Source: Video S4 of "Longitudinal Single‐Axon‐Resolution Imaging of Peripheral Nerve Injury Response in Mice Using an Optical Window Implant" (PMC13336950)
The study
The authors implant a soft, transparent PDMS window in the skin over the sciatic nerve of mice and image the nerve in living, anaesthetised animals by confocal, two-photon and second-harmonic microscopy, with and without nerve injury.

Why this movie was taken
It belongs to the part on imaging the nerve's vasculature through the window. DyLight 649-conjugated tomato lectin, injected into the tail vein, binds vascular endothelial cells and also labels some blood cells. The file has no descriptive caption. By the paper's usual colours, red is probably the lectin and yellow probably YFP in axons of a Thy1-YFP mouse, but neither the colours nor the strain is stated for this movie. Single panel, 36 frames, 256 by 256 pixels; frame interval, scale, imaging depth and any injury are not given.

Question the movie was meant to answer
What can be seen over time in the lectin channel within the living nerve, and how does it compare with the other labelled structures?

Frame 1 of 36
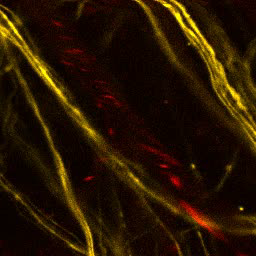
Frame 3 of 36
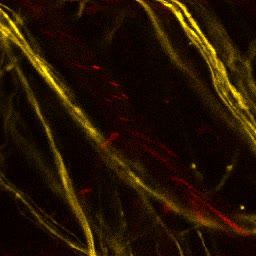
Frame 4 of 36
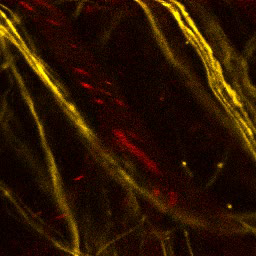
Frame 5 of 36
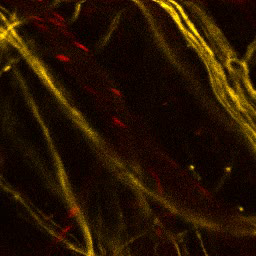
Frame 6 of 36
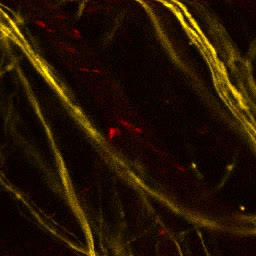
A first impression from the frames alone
Streak tilt may encode flow direction and relative speed, which the notes left as unknown. Frames: in resting frames, most lumen streaks tilt the same way but lie clearly shallower than the vessel axis, and no streak can be followed into the next frame. Established: in a raster scan, a moving cell is sheared, so its tilt (sideways shift per scan line) is its sideways velocity divided by the slow-scan speed. Inference: a shallower tilt than the axis means that cells travel along the slow-scan direction faster than the scan advances, by roughly two- to threefold on a rough reading of the tilts. This predicts that a cell crosses more than one field per frame time, which would explain why none is seen twice. If lines were scanned from top to bottom, blood runs from the upper end of the vessel toward the crossing with the main bundle. If they were scanned from bottom to top, the direction reverses. The constant tilt argues against an alternating slow axis.

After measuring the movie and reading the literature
Slanted blood-cell streaks show relative flow speed
Blood cells in one mouse sciatic-nerve vessel appear as slanted streaks, best explained by cells outrunning the microscope's line-by-line scan, so a single frame hints at how they move relative to that scan; the effect is already known and used in other tissues.

Three limits come first. No scan metadata, rotated scan or line scan is available, so the cause is inferred from shape. No second movie repeats the effect. The absolute flow direction rests on one breath.

Lectin-marked blood cells stream through a broad vessel beside the axons. The first reader saw streaks leaning one way, shallower than the vessel, and proposed that the lean records flow relative to the scan. The observation holds for the upper trunk: 170 of 177 elongated streaks over 28 resting frames lean with the vessel yet shallower, at a median of 21 degrees against an axis of 53. It survives other thresholds, all shapes and raw red. In the lower trunk the streaks come close to the axis and only 38 of 61 are shallower. In the left branch 31 of 32 mirror the lean, but this is lost without subtracting the yellow channel.

Two further features favour scan shear. Tilt steepens from 17 degrees mid-lumen to 34 near the wall, and streaks lengthen as their tilt nears the axis. Cells moving with the scan, faster than it and fastest in mid-lumen, reproduce those tilts in simulation; plug flow, slow flow and flow against the scan do not. The parameters were chosen after the measurement, and simulated streak heights fit poorly, so the model is consistent rather than proven.

Allowing for cell size, cells in the upper trunk move along the scan direction about 2.3 times as fast as the scan. Other estimators give 1.3 and 3.4, so 'two- to threefold' is plausible only. In the lower trunk estimates straddle 1. No cell recurs in the next frame, as expected, but apparent dead time between scans makes that weak evidence.

Which way the scan runs is less certain than I first judged. In frame 4 a breath begins partway down and worsens to the bottom, favouring top-to-bottom scanning by 2 to 10 misfit bands of 576. Without frame 4 the two senses tie at 2 each, and the companion flow movie does not separate them. Blood probably runs downwards and divides, as in an arteriole, but the reverse remains open.

The source paper says that these videos enable tracking of blood flow; I found no direction, speed or scan distortion in its text or supplement. Its figures were not available. The principle is established: RVDM extracts velocity from distorted red-cell images, and the stretching law is published for line scans. What is new is only this uncalibrated instance in one sciatic-nerve vessel. Its practical message is that streak shapes here should not be read as cell shapes.

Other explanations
1. Stationary, slow or wall-attached oblique cells (about 3%): no recurrence between frames, and slower-than-scan flow gives streaks steeper than the axis in simulation. 
2. Elongated cells or clumps, or oblique/helical flow, adding to shear (about 4% as sole cause): would not readily give the wall gradient and near-axis tilt downstream; cannot be excluded as a contribution, and would bias the speed ratio. 
3. Compression or display artefact (about 1%): the tilt survives raw red and other thresholds in the upper trunk, and differs by vessel. 
4. Flow against the scan (about 2%): predicts opposite-sign tilt; 3 of 177 upper streaks have it. 
5. Bottom-to-top scan, hence upward, converging flow (about 30%): tilt cannot exclude it.

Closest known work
PMC6048163 (Nat Commun 2018, opened), nearest: RVDM derives red-cell velocity from cell images distorted by slow 2D scanning, using scan speed, flow direction and angle; calibrated, in mouse ear skin, and warns that flow against the scan shrinks cells. Same principle and use. Left as new: only this sciatic-nerve vessel, uncalibrated, and the mid-frame breath as a hint of scan sense. 
PMC6610068 (opened): apparent size = size x Vscan/(Vscan - Vcell), the same stretching law, for brain line scans. 
PMC6516827 (opened): raster video shows retinal cells as bright streaks, too slow to quantify; uses a frozen slow scan. 
PMC7758475 (opened): line scans in mouse sural-nerve microvessels, 0.12-7.25 mm/s; different method and vessel size.

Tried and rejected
- Scan sense from breathing: depends on frame 4 alone (2 vs 10; without it 2 vs 2); S5 36 vs 38. 
- Regression of x on y: ratio 1.28 upper, 0.82 lower, 1.60 left; probably biased low by blur, which I did not measure. 
- Absolute speed: no scale or frame time. The breath fit suggests the scan fills only a small part of the frame interval, but the best fraction shifts (0.05-0.3). 
- Volume-flow balance: widths 30, 30, 11 px, third branch unmeasured. 
- Left branch without yellow subtraction: mirrored tilt lost. 
- Lower right branch: near vertical, mixed angles, not fitted. 
- S5 as replicate: mixed angles. 
- Streak height in simulation: poor match.

